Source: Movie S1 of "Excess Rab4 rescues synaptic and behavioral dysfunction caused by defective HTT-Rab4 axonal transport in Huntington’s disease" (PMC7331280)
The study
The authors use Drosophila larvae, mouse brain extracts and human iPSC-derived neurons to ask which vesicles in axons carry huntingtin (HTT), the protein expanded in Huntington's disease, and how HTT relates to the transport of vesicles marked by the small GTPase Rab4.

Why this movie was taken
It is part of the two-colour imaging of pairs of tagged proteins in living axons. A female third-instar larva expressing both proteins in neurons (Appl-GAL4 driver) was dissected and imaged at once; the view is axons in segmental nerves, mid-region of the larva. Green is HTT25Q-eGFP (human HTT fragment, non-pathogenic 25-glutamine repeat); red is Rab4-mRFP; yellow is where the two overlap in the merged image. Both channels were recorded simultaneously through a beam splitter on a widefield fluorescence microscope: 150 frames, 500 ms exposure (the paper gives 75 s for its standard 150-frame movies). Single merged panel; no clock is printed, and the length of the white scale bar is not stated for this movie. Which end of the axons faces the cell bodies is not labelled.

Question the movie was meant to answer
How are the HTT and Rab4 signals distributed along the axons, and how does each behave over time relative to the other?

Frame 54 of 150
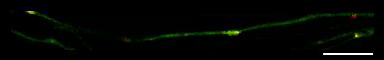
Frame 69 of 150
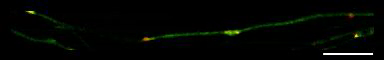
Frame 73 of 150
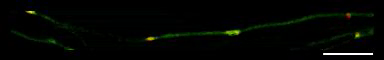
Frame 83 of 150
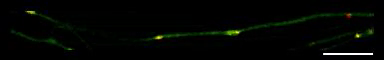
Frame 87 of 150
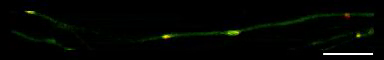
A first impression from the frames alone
Lead carrier turns from Rab4-dominated to balanced just after meeting an oncoming HTT-Rab4 carrier, and stays so. Seen: the lead carrier is Rab4-weighted at frames 56-69, a carrier running the other way overlaps its leading side at about frame 67, and by frames 73-77 HTT25Q and Rab4 are nearly balanced. Apart from brief fluctuations they stay so to frame 150. Inference: the meeting may have transferred HTT-bearing membrane by fusion or tethering in mid-axon. Early and recycling endosomes can fuse, but en-route exchange between oppositely moving axonal carriers would be notable. Main rival: the carrier enters better-focused, HTT-filled axon at the same moment.

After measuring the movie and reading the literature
Vesicle colour change probably from focus, not exchange
In the one meeting seen, a bright axonal carrier does turn from orange to yellow after an oncoming carrier reaches it, but its green signal does not rise at contact, it rises seconds later as the carrier sharpens, and it was already yellow when the movie began, so transfer of huntingtin is not supported.

The tests that would settle the cause (focal series, bead calibration, raw data, repeat meetings) cannot be run: there is one meeting, of one carrier, in one compressed movie. Some tests I could run went partly against my own reading, as stated below.

A bright carrier of huntingtin (HTT, green) and Rab4 (red) crosses the field, towards the synapse by the orientation printed on the matching Fig. 2a kymograph. Near frame 66 a fainter carrier coming the other way reaches it. Afterwards the lead carrier is yellower: subtracted green/red rises from 0.62 to 0.84. Both are real.

The link between them fails. In the five frames after contact green is flat (+15, SE 107). Red rises (+339, SE 111), which would suit docking as well as better focus. The ratio climbs later, with a best step at frame 73 and near-equal fits at 78 and 82. The oncoming carrier's green (~500) is also less than what the lead gains (~850, later ~1,400).

Nor was the yellow state new. In frames 1-3 the carrier is sharp and balanced; it turns orange as it blurs and fades by frame 10, and yellow again when it sharpens. With flanking background the starting ratio (0.84) matches the later one (0.80-0.93); with temporal background the start is lower (0.67-0.78).

Focus is therefore the best explanation, but not a proven one. A model with red brightness and local axon green, trained on frames 1-11, predicts the frames after contact to within 0.06, yet misses the frames before contact by 0.12-0.16. Trained on both no-meeting spans, it underpredicts the late ratio by 0.13-0.25. A second carrier in the same axon shows no such rise, so greener axon alone is not the cause. A slow real change in HTT cannot be separated from focus.

The oncoming carrier may simply have passed: one of similar brightness and colour appears on the far side at frames 87-93, at a plausible speed. Its path between is dark, so identity is inferred. Static structures show no channel shift. In Movie S7, with different proteins, two carriers overlap and separate; the brighter loses 22% of its green, the fainter gains none, and a carrier with no meeting gains 10%. Brightness drifts here without evident transfer.

The paper plots this track and its colour shift in Fig. 2a without discussing it; Fig. S8a shows still blockages with another HTT. What remains is a caution: in a widefield merged kymograph, colour is not a safe measure of cargo make-up when focus changes.

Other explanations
1. HTT-bearing membrane transferred at contact (about 5%). For: the oncoming track ends at the lead carrier; the ratio is later higher, and part of the rise survives both background methods. Against: no green step (+15, SE 107; expected perhaps +330, inference); the oncoming G (~500) is below the later gain (~850 by frames 72-81, ~1,400 after 82). 

2. Fusion or docking with little colour effect (about 10%, overlapping with the best explanation of the colour). For: R rises 339 (SE 111) at contact, near the oncoming R; no exit detected in the dark stretch x 90-138. Against: G does not rise with it and focus is improving. Injected exit tracks of 4 grey levels were recovered (z 5.6; ~10 expected), but injection came after clipping and compression, so the failed search is weak. 

3. The oncoming carrier passes through (about 60%, a statement on its fate). For: one leftward carrier appears in the left, in-focus stretch in frames 87-93 (R 430, G 422 at frame 90, against R 513, G 499); needed mean speed ~4 px/frame, against 3.3 before and ~5-6 after. Against: path between frames 67 and 87 unseen; automated line score only z 1.4. 

4. Global channel change (under 3%): bouton G/R 1.67 to 1.58, red spot 0.90 to 0.87 between frames 66-72 and 72-81; no upward step. 

5. Slow real change in HTT on the carrier, unrelated to the meeting (about 10%): fits the late ramp and the failed models; not separable from focus here.

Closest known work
Nearest: PMC7331280 (opened), the same carrier and proteins, reporting co-migration. PMC6385319 (passages opened): APPL1 fluctuates on APPL1-TrkB double-positive axonal carriers; a changing marker on a moving carrier, but different proteins, and no head-on exchange in the passages read. PMC12005423 (passages opened): autophagosomes and newly formed endosomes do not normally merge in mid-axon; different organelles. PMC13070254 (passages opened): Drosophila axonal Rab4 vesicles; matches for fusion/exchange concern other matters. Left as new: nothing established, only the unreported meeting itself. Searches gave no title or opening describing head-on exchange; not proof of absence.

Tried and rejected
Green step at contact: not found. Global gain change: not found. Two-predictor focus model: partial failure, reported above. Second carrier as control: does not show the rise (unstable in a check, 0.48-0.92). Dark-stretch exit search: negative but weak. Automated leftward search on the left: early hits come from the lead carrier itself; the frame 89 track is best of the rest, z 1.4. 

S7 contact: two carriers overlap at about frames 68-77 and separate, matched by brightness (circular if they had swapped), with a third fast carrier crossing nearby. The brighter loses G, 2306 (SEM 45) to 1804 (SEM 38), well beyond scatter; the fainter is unchanged, 1488 to 1439; a carrier with no meeting gains, 3135 to 3449. The loss is not matched by a gain in the partner. So carrier brightness changes of 10-22% occur here without visible transfer to a partner; the cause of the loss is unknown.

